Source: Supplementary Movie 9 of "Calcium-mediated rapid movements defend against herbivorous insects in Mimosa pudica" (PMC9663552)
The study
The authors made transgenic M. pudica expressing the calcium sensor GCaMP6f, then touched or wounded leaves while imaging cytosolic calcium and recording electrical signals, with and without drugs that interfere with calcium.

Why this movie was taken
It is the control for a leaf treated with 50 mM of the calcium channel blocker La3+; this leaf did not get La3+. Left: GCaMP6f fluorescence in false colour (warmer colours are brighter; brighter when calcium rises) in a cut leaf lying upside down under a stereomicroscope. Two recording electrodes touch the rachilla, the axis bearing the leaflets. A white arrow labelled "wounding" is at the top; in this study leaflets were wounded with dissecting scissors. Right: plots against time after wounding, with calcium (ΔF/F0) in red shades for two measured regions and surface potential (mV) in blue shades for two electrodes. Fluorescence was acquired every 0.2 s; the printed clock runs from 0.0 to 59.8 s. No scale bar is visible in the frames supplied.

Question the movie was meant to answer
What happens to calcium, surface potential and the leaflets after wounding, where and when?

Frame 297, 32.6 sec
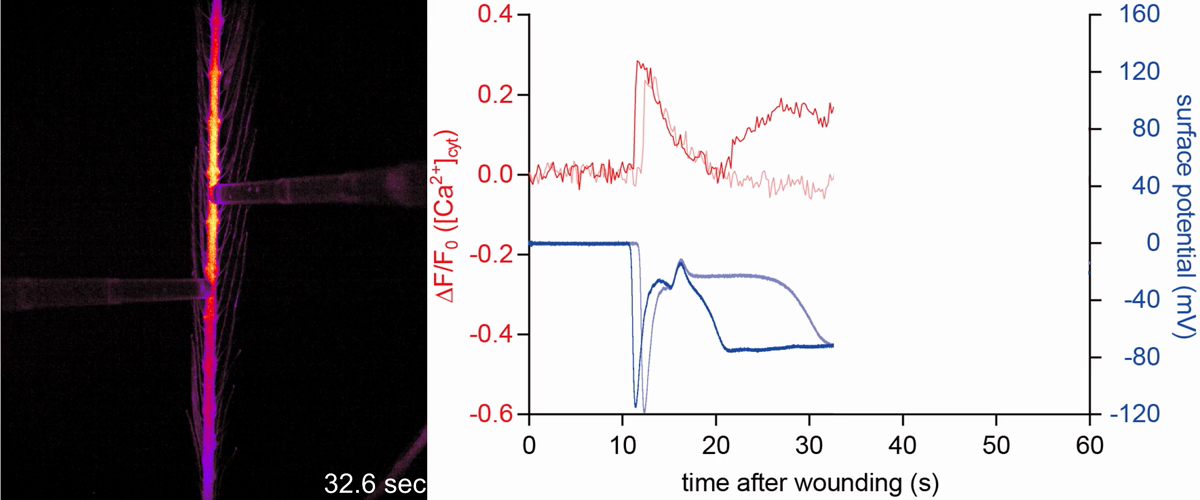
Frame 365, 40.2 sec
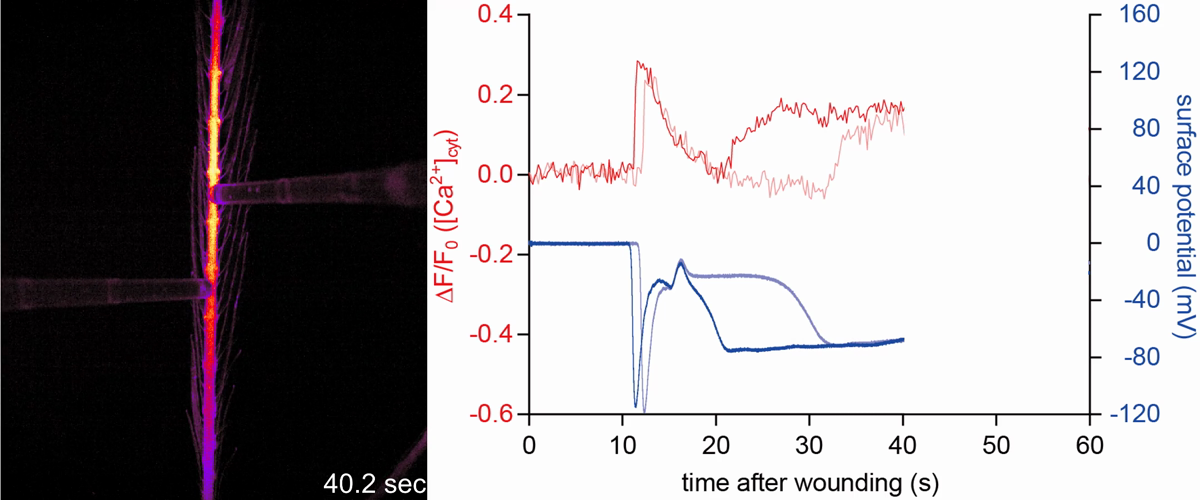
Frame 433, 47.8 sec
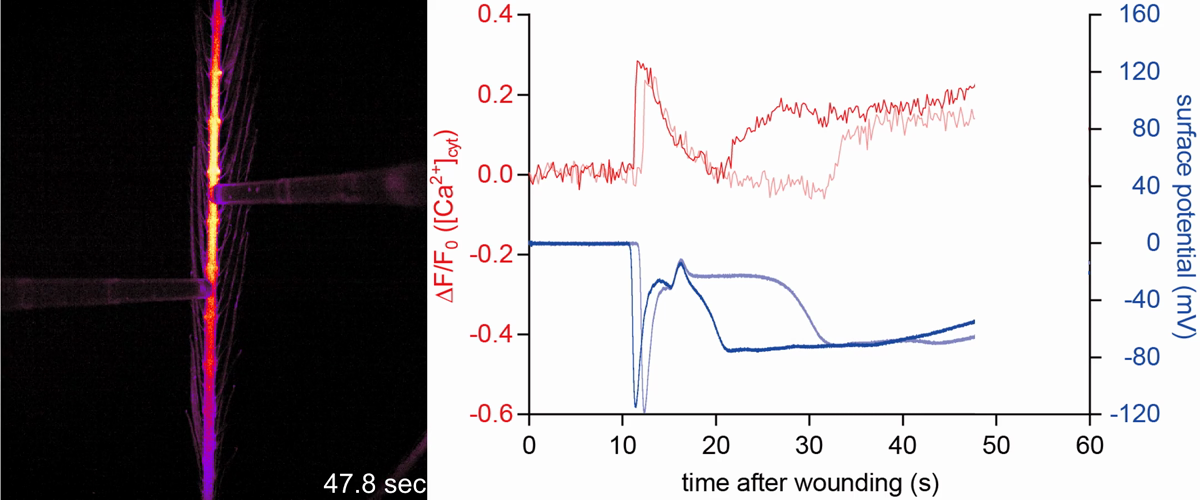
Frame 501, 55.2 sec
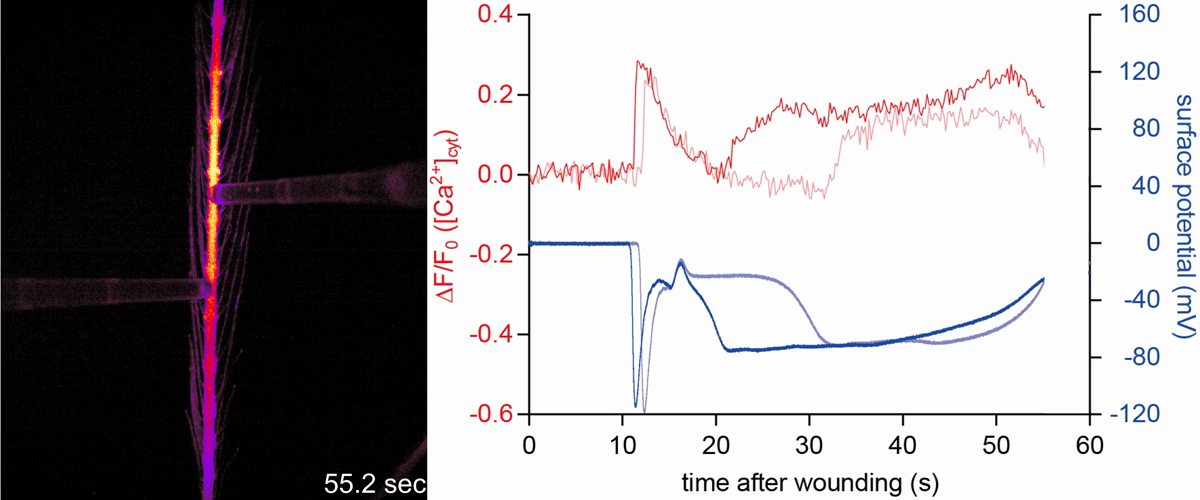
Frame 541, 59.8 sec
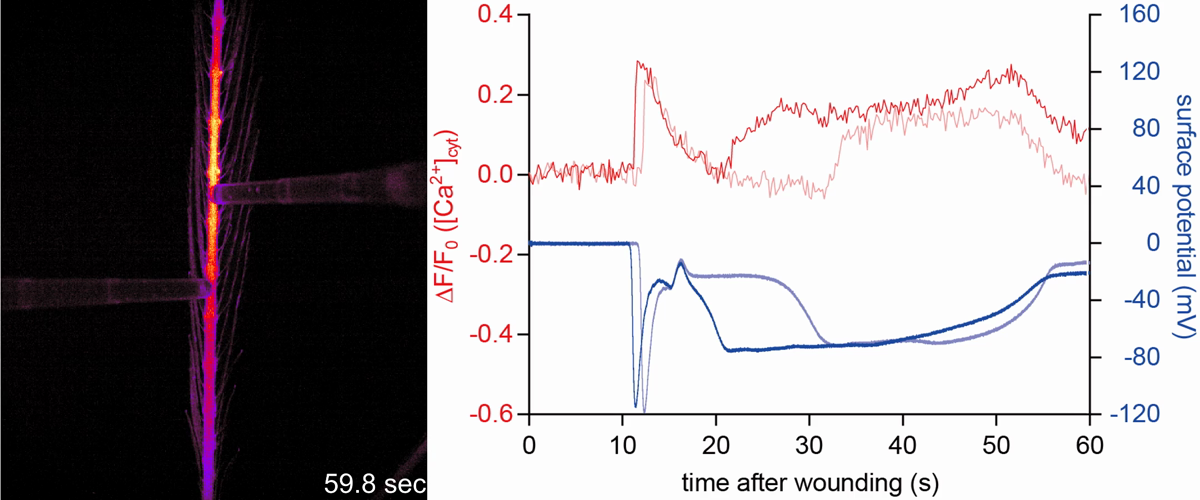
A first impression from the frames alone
The slow calcium front stalls inside tissue that the fast wave crossed at full pace. Seen: the second calcium front crosses the stretch between the electrodes steadily. Past the second electrode it moves less than half as fast, weakens, and stops by about 46 s roughly two leaflet pairs on. The axis beyond shows no second rise, although the fast wave ran to the end of the view. Known: action potentials are regenerated, while variation potentials usually fade with distance. Inference: one axis carries two calcium signals with different range rules, and a wound chemical diluting or losing flow in the xylem would give this stall. Alternatives are tissue still refractory or depleted after the first wave, lower sensor level toward the pinna base, or an effect of contact or moisture at the second electrode.

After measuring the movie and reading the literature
Slow wound signal dies where fast signal passes
In one wounded sensitive-plant leaf, a fast calcium wave crossed the whole visible leaf axis, but a second, slower calcium front slowed and died out about 6 mm past the second electrode, in tissue that had just responded to the fast wave; a second leaf showed a similar but less clear fading.

What could not be tested comes first. No dye, pressure, no-electrode long record or within-leaf comparison of directions is available, so the cause is untested. One clear case and one weaker case of the stall exist among three basipetal records.

When a Mimosa leaflet is cut, two calcium signals run down the rachilla. The first moves at roughly 5-6 mm/s, accompanies the action potential and reaches the end of the view. The second crosses between the electrodes from about 21 s at 0.56 mm/s. I rebuilt intensity from the false colours and made kymographs; recovered traces resemble the authors' plots.

The stall is real in this leaf. The slow front keeps its speed for about 3 mm past the second electrode, slows to about 0.36 mm/s, and is last clearly detected near 45 s, about 6.3 mm past it. Amplitude holds at 0.09-0.10, then falls to nearly zero within about 1.5 mm. The first reader's 'less than half as fast' is wrong on average: it is 75%.

The fast wave is the internal control: where the slow signal is absent the sensor had reported 0.08-0.17, so weak expression or display thresholding is unlikely. The stop is not at an electrode and precedes the half-fall at 52.6-56 s.

Movie 8 also fades, about 8 mm past its second electrode, but its fast-wave control there is weak and its last rises meet the general decay. Movie 13, also basipetal, speaks against general slowing: about 1.5 to 2.5 mm/s with no deceleration before the record becomes unusable at 18 s. Acropetal Movies 10 and 14 show no stall in view. Movies 13 and 14 have similar speeds, so opposing transpiration flow is not supported.

The likeliest account is ordinary for variation potentials: a xylem-borne chemical or pressure change weakens below threshold. Published work states that these signals lose speed and strength with distance, and Arabidopsis calcium waves follow a bulk-flow dye. The sharp edge and the leaf-to-leaf differences leave a tissue boundary toward the pinna base open.

The source plots the second phase at two regions and gives first-peak speeds, but no range or end point in the material read. Supplementary Figs 4, 6 and 13-16 were read as legends only. What remains new is an imaged end point in Mimosa with a fast wave crossing the same tissue: a new case of a known kind.

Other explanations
1. Display threshold or weak sensor: against in the main leaf, where the same rows report the fast wave at 0.08-0.17. The control is weaker in Movie 8, where fast peaks near the end point are only about 0 to 0.06 (rows 440-480). ~0.05.
2. Electrode or moisture effect: against; speed is equal either side of electrode 2 and the stop is ~6 mm (Movie 9) and ~8 mm (Movie 8) past it. The decisive no-electrode long record was not available. ~0.05.
3. Refractory or depleted tissue after the fast wave: tissue further on had at least as long to recover; a basal gradient in recovery is not excluded. ~0.1.
4. Anatomical or responsiveness boundary toward the pinna base: fits the sharp edge and basal position in both leaves; untested. ~0.2.
5. The wave ran out of time because the whole response ended: in the main leaf the last clear advance (~45 s) precedes half-fall (52.6-56 s), against; in Movie 8 the last rises (~49 s, doubtful ones to 54 s) meet the decay, so it is live there. ~0.1.
6. Focus, bleaching or movement: against; leaflets are folded and the axis looks static, and the rise reverses only where the front arrived. Slow negative drift (~-0.05) is present but is not a front.

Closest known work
Nearest: PMC6872641 (opened, passages): states that VP speed and intensity decrease with distance from the wound and models a concentration threshold. Left as new: an imaged end point of the calcium front in a Mimosa rachilla, with the AP-linked wave crossing the same tissue as internal control.
PMC9663552 (source, opened): same leaf; two phases, no end point.
PMC5601289 (opened, passages): xylem mass flow and leaky pipe reproduce VP slowing; not Mimosa imaging.
PMC9586480 (opened, passages): Arabidopsis vascular calcium waves at 0.1-0.5 mm/s match a bulk-flow dye in both directions; local and distal waves slow with time; no AP crossing the same tissue in passages read.
PMC7284940 (opened, passages): Mimosa review, AP versus VP and Ricca's xylem substance; no calcium map.
PMC12054841, PMC7919029, PMC11511009, PMC10198565: search abstracts only, not opened.

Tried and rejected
ImageJ Fire colour table fitted badly (residual 30-70) and was replaced. Half-maximum timing was biased by a second late rise; onset and steepest rise were used. A check searches near a guided line, so its speeds are partly constrained. Movie 8 mid-axis speeds are erratic and its amplitudes (late minus minimum) are biased upward with a floor of ~0.013-0.02. Movie 10 scores are strong only for y below ~190 (about 10 mm); below that z is ~1, probably because its noise window includes the fast wave, so the ~19 mm track rests on the visible kymograph ridge. Movie 10 has other late changes in its lower half, not explained, and its basipetal side was not tested. Movie 13 has a brightness step everywhere at ~18 s. Scale for other movies is assumed equal. A La3+ leaf seen in folder other5 was not opened by me and is not counted.

